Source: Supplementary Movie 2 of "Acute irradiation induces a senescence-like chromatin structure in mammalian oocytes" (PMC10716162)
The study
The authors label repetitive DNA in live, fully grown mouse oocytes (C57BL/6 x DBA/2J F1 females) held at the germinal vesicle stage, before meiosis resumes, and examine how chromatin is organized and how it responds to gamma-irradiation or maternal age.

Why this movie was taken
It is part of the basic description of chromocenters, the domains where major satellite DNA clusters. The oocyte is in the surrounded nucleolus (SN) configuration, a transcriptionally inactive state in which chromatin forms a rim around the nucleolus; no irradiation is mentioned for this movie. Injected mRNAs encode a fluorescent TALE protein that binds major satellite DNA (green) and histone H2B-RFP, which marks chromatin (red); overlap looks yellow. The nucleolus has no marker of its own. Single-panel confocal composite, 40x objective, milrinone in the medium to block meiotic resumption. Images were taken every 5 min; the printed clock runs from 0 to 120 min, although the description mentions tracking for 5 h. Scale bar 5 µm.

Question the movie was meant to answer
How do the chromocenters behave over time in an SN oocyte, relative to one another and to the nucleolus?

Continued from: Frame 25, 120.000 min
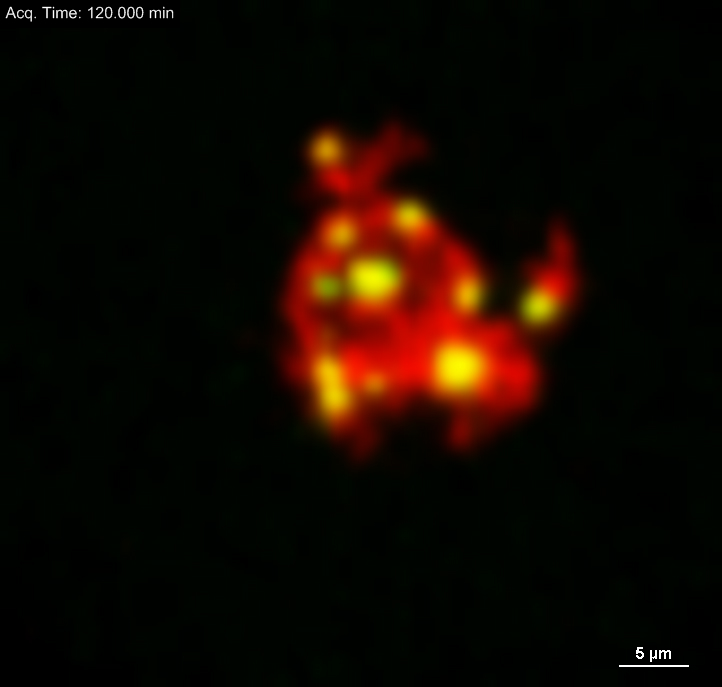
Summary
In this fully grown, meiotically paused oocyte, silent chromatin wraps the nucleolus, and major satellite DNA from different chromosomes gathers into chromocenters there. At 0 min the TALE protein marks about a dozen foci, and H2B already forms a rim around a dimmer interior, probably the unmarked nucleolus.

The rim chromocenters turn about 20° clockwise by 15 min, nearly all the way back by 30 to 35 min, and about 15° clockwise again from 90 to 105 min. During the first turn each follows a rigid turn to within about 0.5 µm, so the rim moves much like one shell, while outlying chromatin does not follow. The large domain on the nucleolar face also lags; it starts about 6 µm from the largest rim domain, reaches 8 µm by 5 min and stays roughly 8 to 10 µm away from 25 min on. Smaller foci repeatedly touch it and separate (20 to 30, 55 to 65, 95 to 105 min). A faint focus projects from the largest rim domain at 50 to 70 min, is unresolved at 75 min and partly reappears. Outlying clusters approach and retreat, probably on chromatin tethers. At 120 min about a dozen foci remain, so contacts change faster than the overall arrangement.

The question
The movie answers partly. Chromocenters move relative to one another by several micrometres, touch and part, but most remain associated with perinucleolar chromatin. The two largest domains can be followed in all 25 frames. The right rim domain stays about 4 to 5.5 µm from the largest, so some spacings are fairly stable. Reversible contact is clearest at 20 to 30, 55 to 65 and 70 to 75 min. The study describes fusion and splitting; these frames show joining and parting, but a 5-min interval and possible depth overlap leave true mixing unproven. Without a nucleolar marker, rotation with the nucleolus cannot be separated from sliding over it. The outlying clusters' failure to follow argues against simple rotation of the whole nucleus. Nothing after 120 min is shown.

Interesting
First, the lower-left pair lies 3 to 4.6 µm apart until 65 min, except for an approach to 2 µm at 40 min. From 70 min it is either unresolved (70, 80 min) or under 3 µm apart, ending at about 2 µm, while pivoting. This could be slow clustering despite reversible contacts. Confidence is low to moderate; longer three-dimensional tracking and photoactivating one domain would test whether satellite chromatin mixes.

Second, the right outlying chromocenter keeps its H2B strand mainly on its outward side (0, 65, 90, 120 min). Near-terminal centromeres might face the nucleolus while chromosome arms extend toward the nuclear envelope. The detached cluster is less consistent: its chromocenter faces the rim at 90 min but away at 120 min. In other work all centromeres of mouse SN oocytes associate with the perinucleolar chromatin [PMC11503394], so the outlying chromocenters here are notable; their H2B links come and go. Confidence is moderate for the pattern, low for attachment; telomere and lamina markers would test it.

Third, the back-and-forth turning could reflect actin-dependent forces. In other work, cytochalasin D dampens chromatin mobility in mouse oocytes, although it also causes excess nuclear F-actin [PMC8977058]. This is a guess here. Tracking nucleolus and envelope markers with and without actin inhibition would test it.

